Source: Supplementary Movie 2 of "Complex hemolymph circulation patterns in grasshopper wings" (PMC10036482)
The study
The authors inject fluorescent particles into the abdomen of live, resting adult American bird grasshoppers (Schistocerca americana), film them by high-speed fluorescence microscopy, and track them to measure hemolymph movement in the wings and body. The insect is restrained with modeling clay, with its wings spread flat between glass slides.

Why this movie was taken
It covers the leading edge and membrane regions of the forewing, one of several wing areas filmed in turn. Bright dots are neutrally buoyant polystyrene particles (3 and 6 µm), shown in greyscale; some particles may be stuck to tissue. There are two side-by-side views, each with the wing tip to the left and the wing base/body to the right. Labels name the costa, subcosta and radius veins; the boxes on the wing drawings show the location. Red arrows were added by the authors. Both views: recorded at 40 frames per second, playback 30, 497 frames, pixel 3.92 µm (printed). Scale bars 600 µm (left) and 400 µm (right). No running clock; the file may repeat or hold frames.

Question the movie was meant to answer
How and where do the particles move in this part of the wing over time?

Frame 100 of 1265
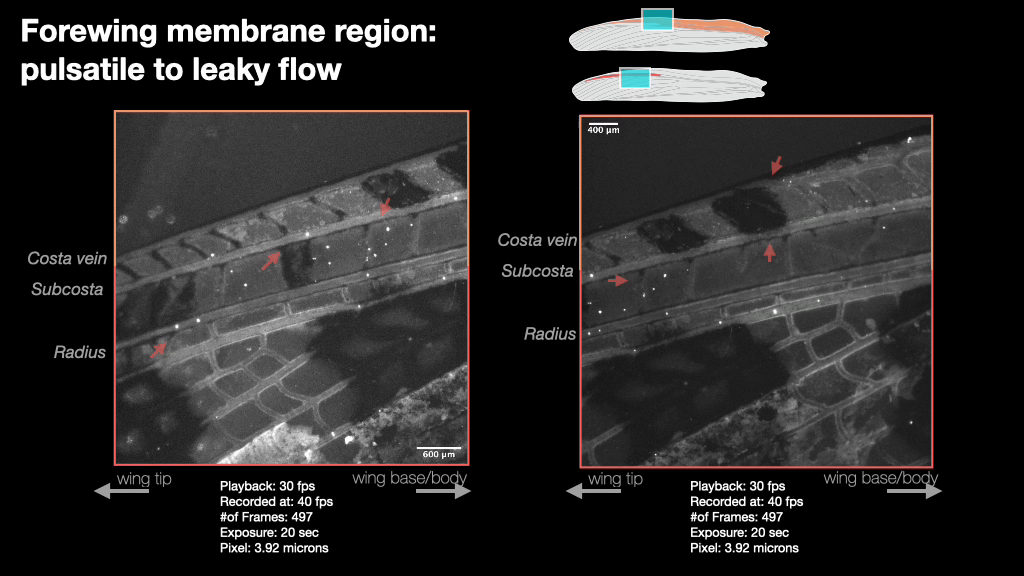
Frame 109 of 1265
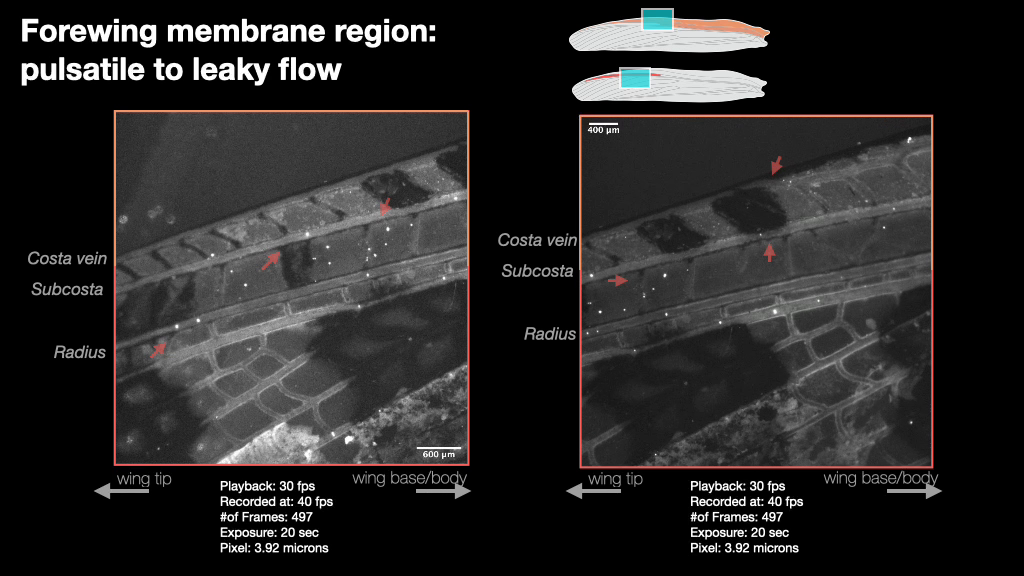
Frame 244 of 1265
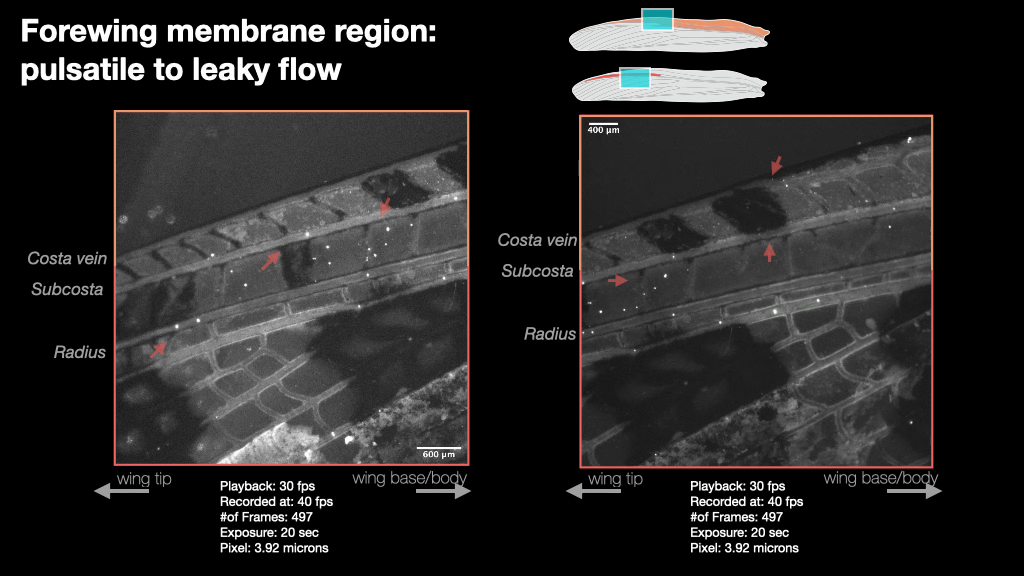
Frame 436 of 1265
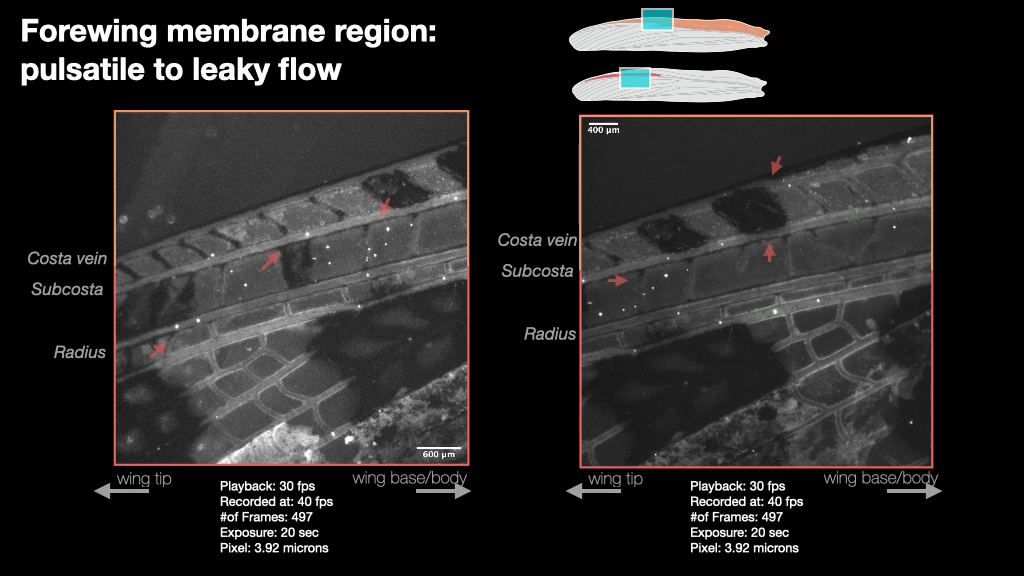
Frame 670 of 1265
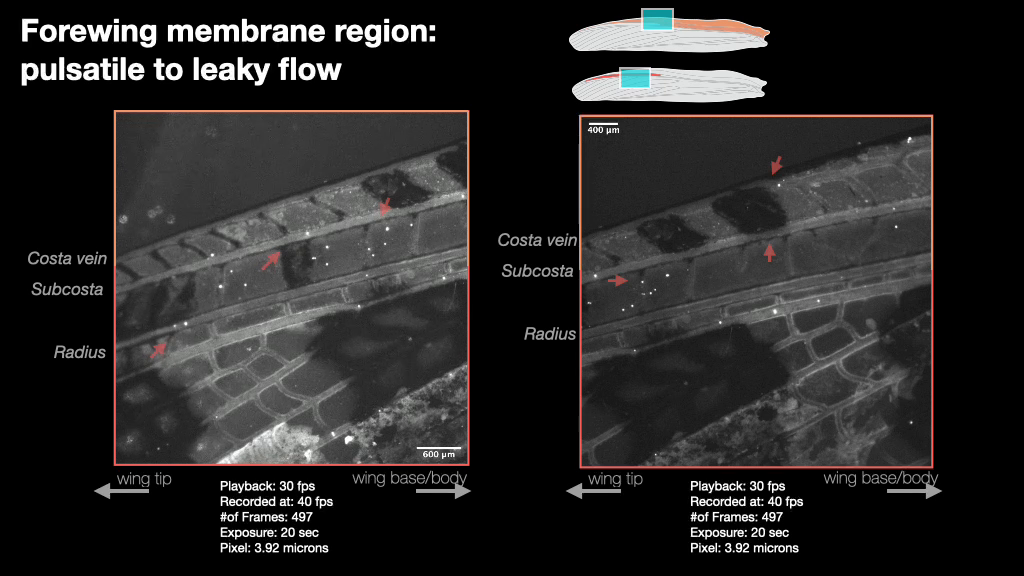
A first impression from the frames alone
A cross-vein junction passes tracers from the subcosta into the membrane on one pulse but not on the one before. In the second pulse the leading subcostal tracer reached the cross-vein mouth, halted while the tracer behind it was still moving, and slid back. In the third pulse it turned down the cross-vein and stopped about 0.37 mm into the membrane space. A second tracer followed, then partly recoiled. Entry was therefore conditional during similar forward strokes. Possible reasons are a pressure threshold, a narrow or flexible mouth acting like a soft valve, or the tracer's lateral position in the vein. A gated inlet would explain how a pulsing vein supplies a slow, leaky sheet without losing everything on the backstroke. This rests on one tracer rejected and then admitted, so valve action is only a guess.

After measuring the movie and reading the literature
One tracer stalled at a wing-vein side opening
In a grasshopper forewing, one tracer bead of four arrivals stopped for about three-quarters of a second at a vein's side opening while beads in the membrane beyond kept moving, which looks more like a bead catching near the edge than a valve closing, though neither cause was tested directly.

The grasshopper forewing has a pulsing subcostal vein beside a slow blood-filled membrane space. The first reader saw a tracer stop at a cross-vein mouth on one pulse and enter on the next, and suggested a gated inlet.

The event is real. Four arrivals at this mouth were seen in two recordings: one halted and three entered. In pulse 2 the leading tracer reached the mouth at about frame 328, stayed within 0.1 pixel for several samples, crept about 1 pixel and left at 358. The follower meanwhile advanced 46 pixels (0.63 mm), and both reversed within one sample. In pulse 3 both entered.

What could not be tested comes first. No edge or flap is resolved, depth is unknown, and flow within the mouth was not measured. Both a valve and a snag are therefore inferences.

The valve is still the weaker one. Near the mouth, membrane tracers kept moving during the hold: two moved 2.2 and 3.0 pixels towards the base, and one moved 0.9 pixel towards the tip. The two base-side tracers moved more in the halted stroke than in the entry strokes of either view. Two results limit this. A membrane tracer about 3.4 mm away also moved 1.0 pixel towards the base, so part of the motion is general, and a second tip-side tracer hardly moved. Supply through other openings remains possible.

The held bead's path also differed. Over its last three matched positions it ran 0.7-2.0 pixels (10-27 micrometres) nearer the membrane-side wall than the two entries in the same view, a comparison that needs no wall fit, though further back, at x=671, it matched its own later path. The left-view entrant also ran farther from the wall. Its approach speed was similar on both pulses, though the follower's stroke was faster in pulse 3. I read the halt as contact with the upstream edge, at about 65%. Flow leaving upstream is the next rival; it would better explain why the same bead slowed short of the mouth in pulse 1.

In Movie 3 a small tracer sat beside a hindwing junction while a larger one left past it, then left too. It was moving outward, so the match is loose.

The paper reports leak into the membrane, stops, reversals and several directions at junctions, and its review file records sticking particles. Fig. 1 draws a valve only at the wing-heart return veins. Cells delayed at branch points are known in microvascular models. What is left is a single-bead anecdote with a probably ordinary cause.

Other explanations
1. Valve, flap or pressure threshold shut the mouth: about 10%. For: T1 stopped while T2 advanced; T2's stroke was faster in pulse 3. Against: membrane motion near the mouth continued in the hold and was 2-3 times the far control; T1's approach speed was similar in both pulses; the base-side (655,288) tracer fell back after pulses 1 and 2 (+5.1/-4.7, +5.6/-5.9 px), so no one-way action there. Not excluded: supply through other mouths.
2. Flow left the vein upstream, near the cross-vein at x=692, and the last segment stood still: about 12%. For: T2 stopped near x=690; the left-view tracer turned back near the matching cross-vein (x=418); T1 slowed at x=672 in pulse 1. Against: membrane tracers between the two mouths moved towards x=692, not away; T2 passed it at full speed in pulse 3.
3. Lingering at the dividing streamline without contact: about 10%. For: known in branching vessels. Against: held within 0.1 px and near the wall, not mid-stream.
4. Repeated frames or drift: about 2%. Against: other tracers move smoothly in the same frames; reliable stuck dots shifted about 0.1 px.

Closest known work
Nearest opened: PMC10036482, the source: vein-to-membrane leak, stops and reversals, stuck particles. PMC11480766 (opened): red cells get stuck at the apex of a microchannel bifurcation, touch the wall, then enter a branch. Same: delay of one particle. Differs: steady flow, deformable cells, downstream apex, and lingerers ride near the centreline whereas this bead was nearest the wall.
PMC8444497 (abstract only): tidal flow in Lepidoptera wing veins; no tracers.
Left as new: only the record of one bead halted at, then admitted through, one junction. Searches surfaced no gated cross-vein mouths, but cover titles and abstracts only.

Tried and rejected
Nearest-neighbour tracking failed for T2; replaced by background-subtracted peaks along the vein. Threshold reading of the scale bar failed. The local tracker jumped between spots for distal-vein, radius and lower-membrane tracers and on many fixed texture spots in the automatic sweep; those traces are not used. In the left view, tracer (375,255) returned 7.3 px between strokes, possibly a jump between neighbouring beads, so that return is not used. Static dot (688,270) gave an unreliable centroid. My earlier claim that membrane motion spread from this mouth was narrowed after the far control also moved baseward.

